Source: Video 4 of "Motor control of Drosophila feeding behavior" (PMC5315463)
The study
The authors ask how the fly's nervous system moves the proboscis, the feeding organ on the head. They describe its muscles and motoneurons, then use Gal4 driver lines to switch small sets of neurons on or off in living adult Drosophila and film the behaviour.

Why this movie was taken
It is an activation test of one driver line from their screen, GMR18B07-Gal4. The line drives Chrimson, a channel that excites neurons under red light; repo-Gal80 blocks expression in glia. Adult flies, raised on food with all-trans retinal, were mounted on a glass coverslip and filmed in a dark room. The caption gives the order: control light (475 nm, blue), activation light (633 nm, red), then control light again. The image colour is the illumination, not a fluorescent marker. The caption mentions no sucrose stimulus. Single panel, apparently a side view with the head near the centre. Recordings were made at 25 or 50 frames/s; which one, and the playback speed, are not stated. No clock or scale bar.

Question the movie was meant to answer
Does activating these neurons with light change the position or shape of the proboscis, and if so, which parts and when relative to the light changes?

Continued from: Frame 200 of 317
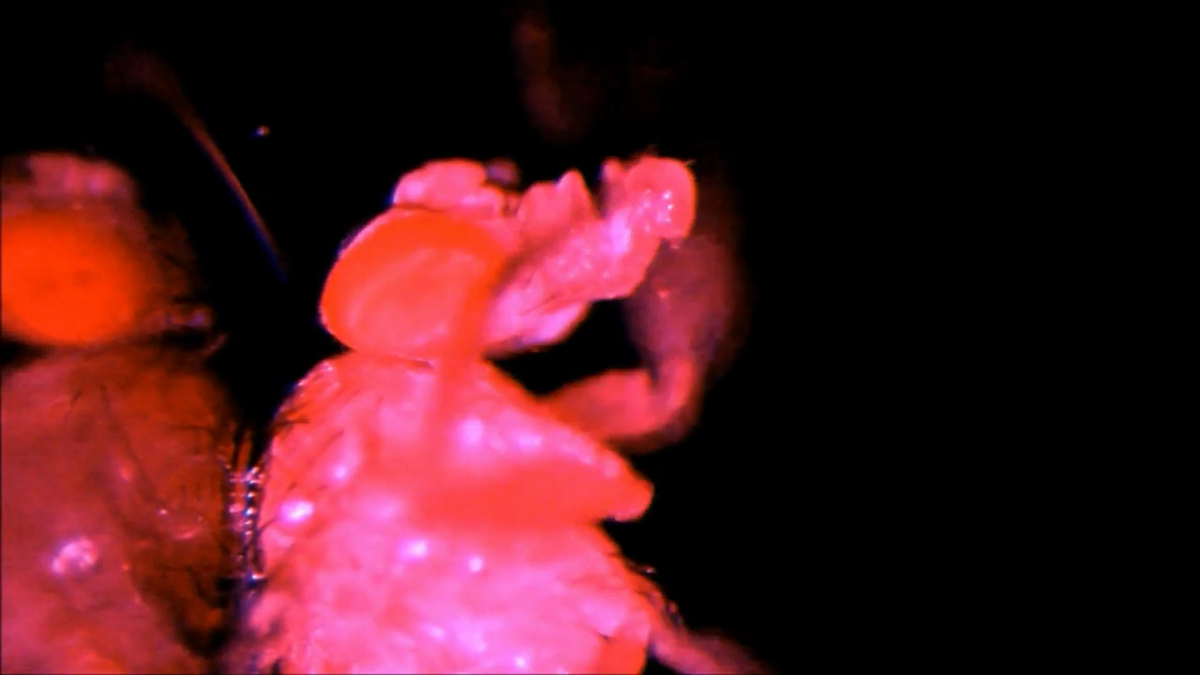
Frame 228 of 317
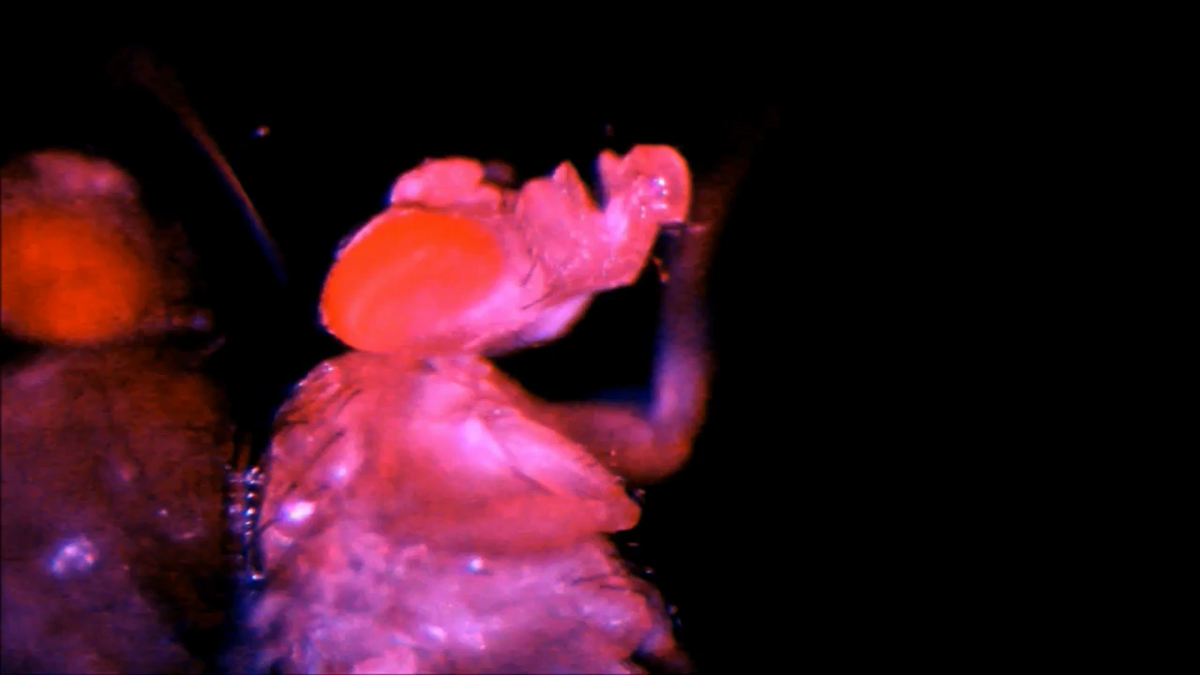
The fly keeps its rostrum protracted through several more leg cycles, as expected if GMR18B07 neurons are still driving the protractors. The best test of leg support comes late in the interval: the foreleg's distal segments swing well away from the head, leaving the proboscis with no visible leg at its tip or underside, yet it neither drops nor folds. It has even tilted somewhat farther toward the antennae, palps and tip together. Leg propping is now unlikely, though sustained contraction still cannot be separated from passive holding. The leg then returns to lie near the tip. The distal part keeps its bend toward the antennae, and the labella do not visibly spread, so the response remains mainly at the rostrum.

At the end, the thorax and its probable reflection in the glass lose most of the added red, so red light is probably being withdrawn, although the head still receives some. The proboscis has not begun to retract. That is uninformative so far: Chrimson must close, firing stop and muscle relax before elastic recoil or retractors could fold it.

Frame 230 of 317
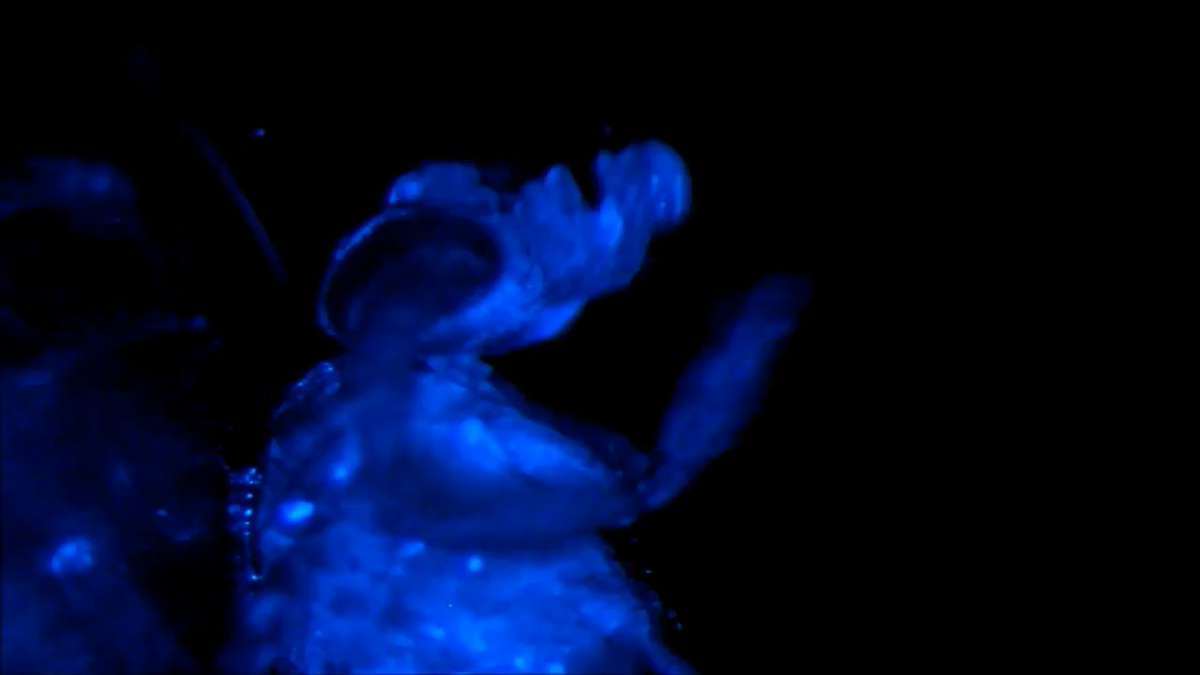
The fly still holds its rostrum out although red light is now gone and only control light remains, so the drive to Chrimson in GMR18B07 neurons should be falling sharply. The palps, the distal bend and the rounded tip keep almost the same positions relative to the eye. The proboscis is more smeared than the eye rim, though, which may mean it has just begun to move.

This brief persistence does not argue against light dependence. In other work, Chrimson takes milliseconds to tens of milliseconds to close, and residual firing and muscle tension outlast the channel current. Control light may also excite Chrimson weakly, though it did not bring the proboscis out before red light.

The foreleg that lay near the tip has again swung well clear, and the proboscis does not drop. Remaining muscle tension or passive stiffness is probably holding it.

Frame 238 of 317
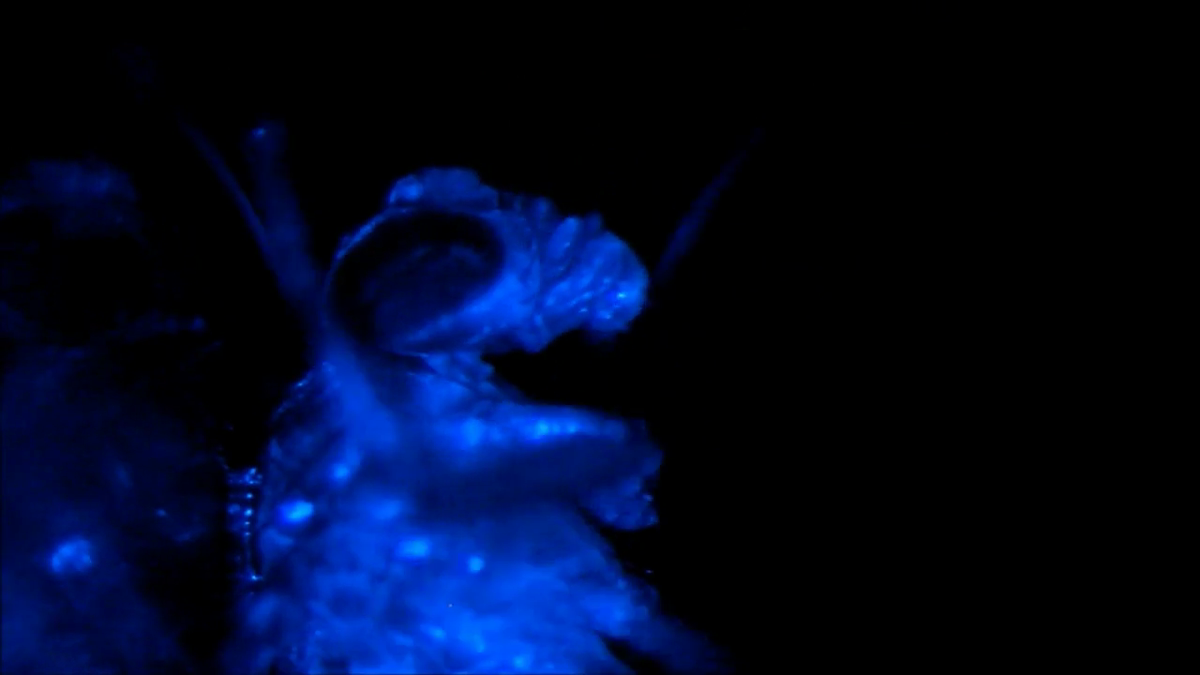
The fly folds its rostrum back within a few frames of losing red light, so protraction probably depended on continuing drive rather than on passive holding, and the passive stiffness I allowed earlier is now unlikely. As Chrimson closes and GMR18B07 firing falls, protractor tension probably decays until elastic recoil, retractor muscles or both pull the organ in; the frames cannot separate these. In other work, rostrum retraction is controlled by muscles 1, 2D and 2V (PMC7316511).

Most of the movement comes first: the tip swings away from the antennal side and toward the head, closing the gap beside the palps. The motion then slows, with the organ drawn into a blunt, wrinkled mass that still stands out by about a fifth of an eye length more than at baseline, so folding is not finished. The eye stays put, so the whole head has not turned, and no leg is visibly pushing the proboscis during the fast phase; a thin leg segment nears the tip only after most of the folding.

The legs keep moving across the switch, whereas the proboscis follows the light. Because the control light was probably on throughout, the fold follows the removal of red. A visual response to changing light still needs a control fly lacking Chrimson or retinal.

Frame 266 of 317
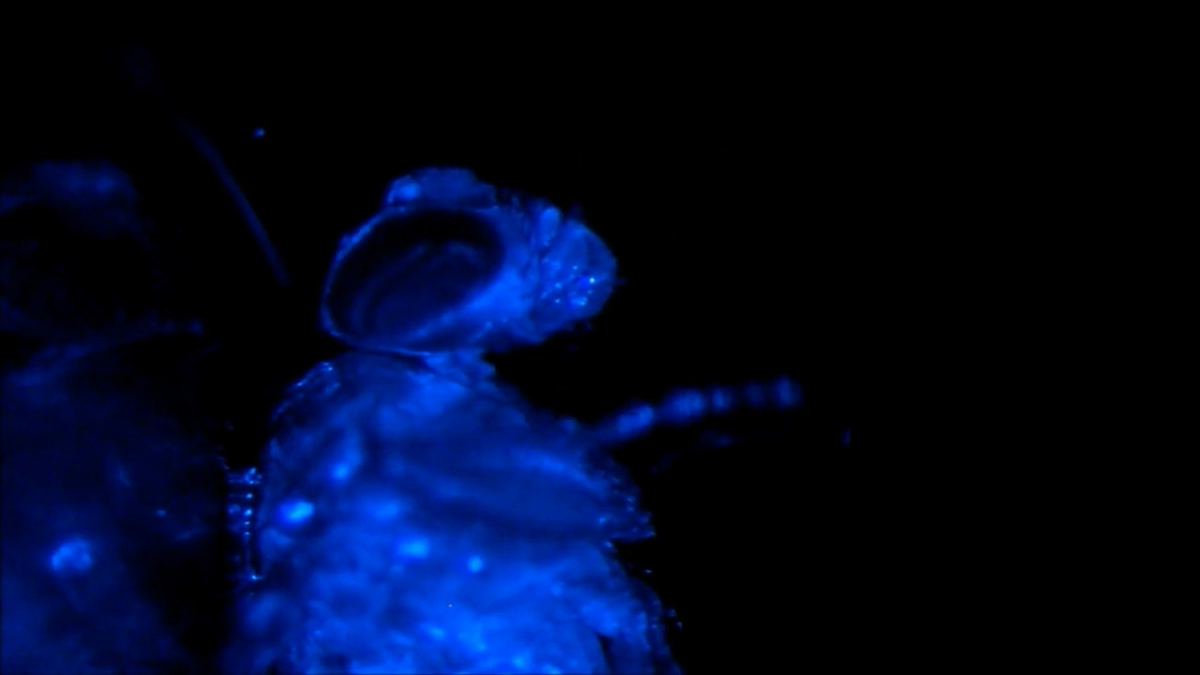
The fly finishes folding its proboscis and keeps it folded under control light, completing the reversal expected once Chrimson drive to GMR18B07 neurons ends. The tip still draws toward the eye, mostly at the start of this interval, then only creeps until it forms a short, rounded mass with a smooth underside, close to its extent before red light. This slow tail probably reflects the last protractor tension decaying while elastic recoil or retractors seat the folded segments, though the movie cannot separate them.

The foreleg coxa swings rearward, and the distal segments pass beneath the head, shading the proboscis, before the tarsus reaches outward. Most of the inward movement precedes that passage, so this leg probably did not push the organ in. The proboscis does not re-extend while the legs keep moving, further separating its light-linked posture from general struggling, and control light alone again fails to bring it out.

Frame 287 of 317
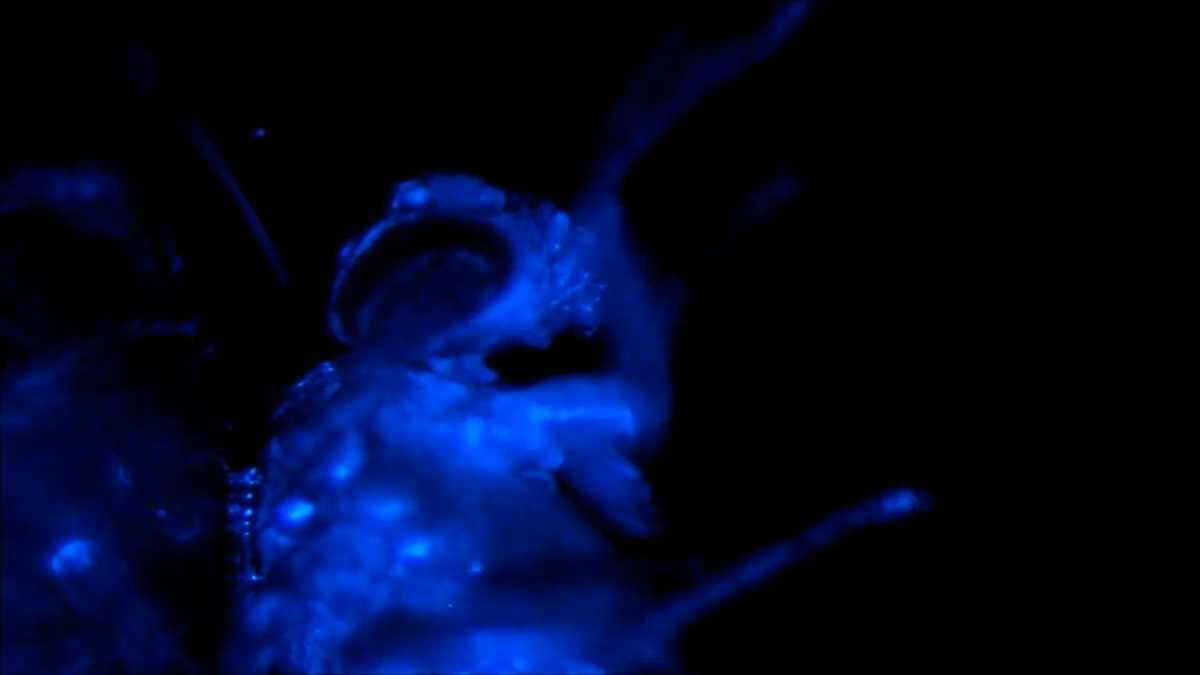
The fly keeps its proboscis folded under control light through another vigorous bout of leg movement, so the light-linked protraction has not recurred now that GMR18B07 neurons have lost strong Chrimson drive. The short, rounded mass holds its outline beside the eye while the tarsus withdraws, the coxa swings out from the thorax, and the distal leg segments sweep past the head. A second leg then reaches out from farther back along the thorax.

At the end, a leg segment crosses in front of the proboscis tip and hides its edge, so a small distal movement there cannot be judged. The eye shifts slightly with the rest of the head, probably from neck movement or a push by the leg, which would explain the proboscis's small displacement without any extension. Leg circuits thus remain active while the feeding organ stays at rest, as before red light. The legs' similar activity in both control periods still gives no sign that they depend on this driver line.

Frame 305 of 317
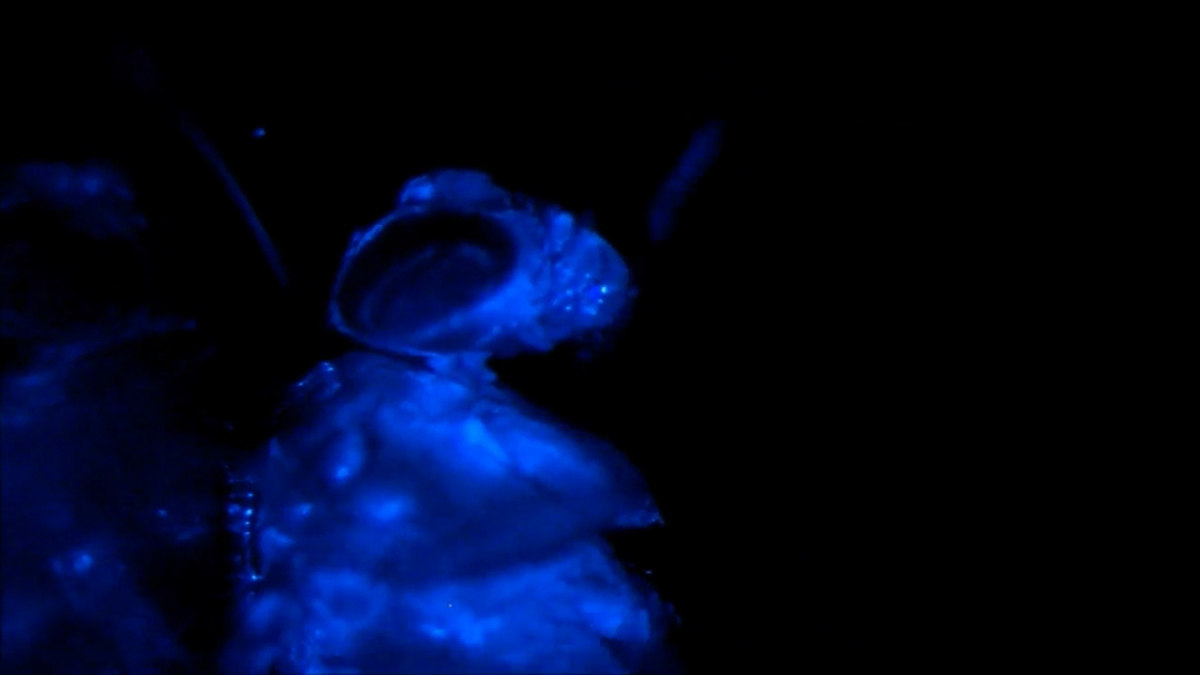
The fly keeps its proboscis folded under control light, so the reversal has held through more leg movement and nothing suggests lingering GMR18B07 drive to the rostrum. When the leg that hid the tip moves away, the rounded end is close beside the eye, so no extension was concealed there.

The foreleg coxa swings rearward until it lies along the thorax, while a distal leg segment crosses the eye and another then appears beyond the proboscis. As this happens, the underside of the proboscis looks fuller and smoother, but the lower rim of the eye changes with it. A slight head roll or tilt, from neck muscles or a leg push, probably explains this better than rostrum movement. A faint patch below the tip late on could be part of the labella or an out-of-focus leg.

The legs then nearly pause while the proboscis stays put, so its folded posture accompanies both active and quieter leg states.

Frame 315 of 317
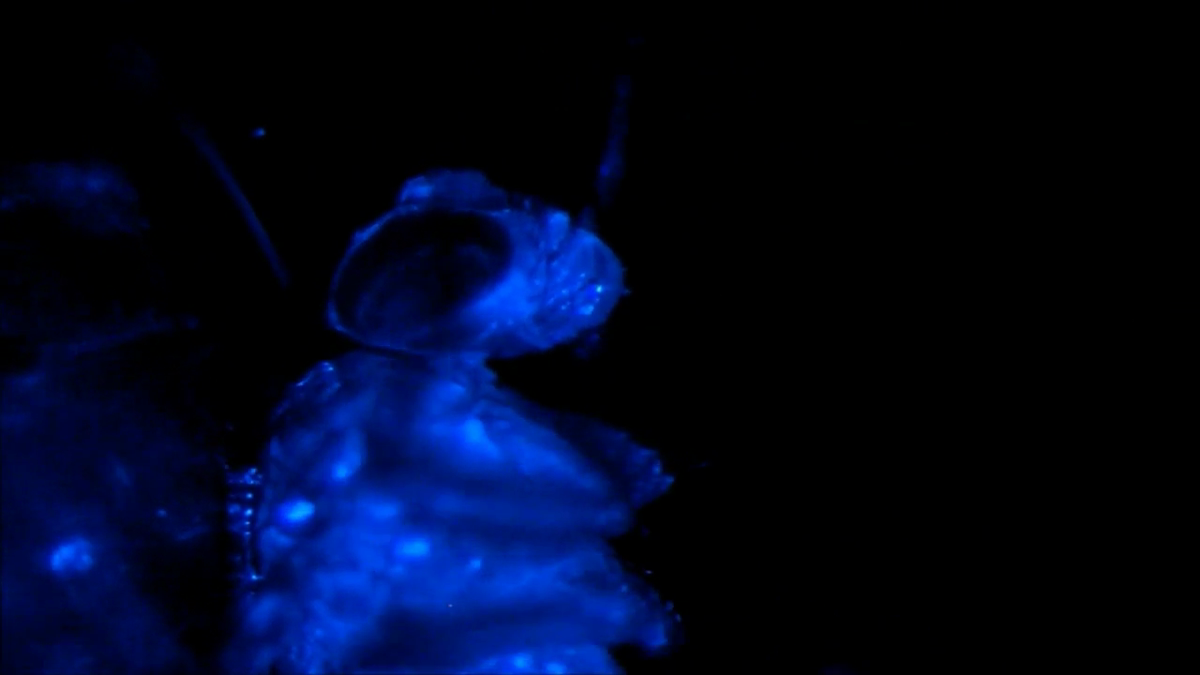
The fly ends the recording with its proboscis folded, so the return to rest after red light has lasted through renewed leg movement. The rounded end stays close beside the eye while the foreleg coxa swings toward the head and then rearward again, apparently exposing its partner behind it. Another leg briefly reaches out from farther back along the thorax. The pause in the legs was therefore short, and leg motor circuits remain active without recruiting the protractors.

The faint patch below the tip fades while the coxa is forward and returns as it swings back, which favours a blurred leg segment over the labella. The slight final shift of the tip is toward the eye, not outward.

Across the movie, the rostrum swings out soon after red light arrives, stays out while rocking slightly, and folds soon after it ends, without clear haustellar straightening or labellar spreading. In other work this line labels the motoneurons of muscle 9, the rostrum protractor, among several others (PMC7316511), so direct motoneuron drive is the likeliest route, though input from other neurons in the line cannot be excluded. One trial without a genetic or retinal control cannot by itself exclude a visual reaction.

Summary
The fly's proboscis is a chain of rostrum, haustellum and labella, moved by opposing muscles under the control of brain motoneurons. Here, red light opens Chrimson in GMR18B07 neurons, replacing taste as the trigger. Under control light (frames 92–127) the proboscis stayed folded while the legs thrashed. Red light arrived at about frame 128, apparently added to a control light that stayed on; the proboscis began to move by 129, and the rostrum was clearly swung out by 133. It stayed out, still bent distally toward the antennae and rocking slightly, through repeated leg cycles until red light was withdrawn at about 228–230. The organ then folded, mostly by 238, and settled more slowly up to 266. It remained folded to 315, near the movie's end. The simplest account is that sustained firing kept the rostrum protractors contracted, and that recoil or retractors refolded the organ when firing fell. In other work this line labels several proboscis motoneurons, including those of muscle 9, the rostrum protractor (PMC7316511). Frame rate and playback speed are uncertain and about a third of the frames repeat, so exact latencies cannot be given.

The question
Largely answered for this fly. Proboscis position and shape change with the light. Comparing frames 92 and 129 shows the folded baseline and first outward movement; 133 and 179 show the rostrum protracted, exposing the probable palps and a bent distal part; 238 and 315 show refolding nearly and fully complete. Rostrum protraction clearly dominates. The haustellum does not visibly straighten and the labella do not visibly spread, although in another movie of the study sweet-neuron activation under similar lighting repeatedly straightens the haustellum. Small changes could still be hidden by blur and passing legs. Leg propping is unlikely, because the organ stays out when the leg swings clear (224). A purely visual reaction is possible in this single trial but less likely given the study's other movies: heating flies of this line that carry TrpA1 produces the same posture, and a fly of another line (GMR58H01) keeps its proboscis folded when red light comes on, though its activated neurons might themselves prevent extension. Flies lacking Chrimson or retinal would settle it.

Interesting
1. The proboscis refolds in a fast phase, then a slow tail (230–266). Protractor tension may decay while recoil or retractors finish the job. I am confident of the two phases, unsure of their cause. Record from the muscles after light-off, or silence the motoneurons of the rostrum retractors.

2. The whole protracted rostrum rocks (most clearly at 179–200): palps and tip tilt together toward the antennae and back while the head barely moves. Fluctuating protractor tension is possible; legs probably add to it, but the tilt also appears when no leg touches the organ (224). The rocking is certain, its source uncertain. Remove the forelegs and repeat, then image calcium in muscle 9 and the retractors.

3. The haustellum stays bent although the rostrum is fully out. In other work, activating the muscle 9 motoneurons alone also extended the haustellum, and muscle 4 extends it directly (PMC7316511). Weaker drive, a different body posture, or the line's other neurons might explain the difference; this is a guess. Measure both joint angles while stepping light intensity, comparing this line with a clean muscle 9 line.

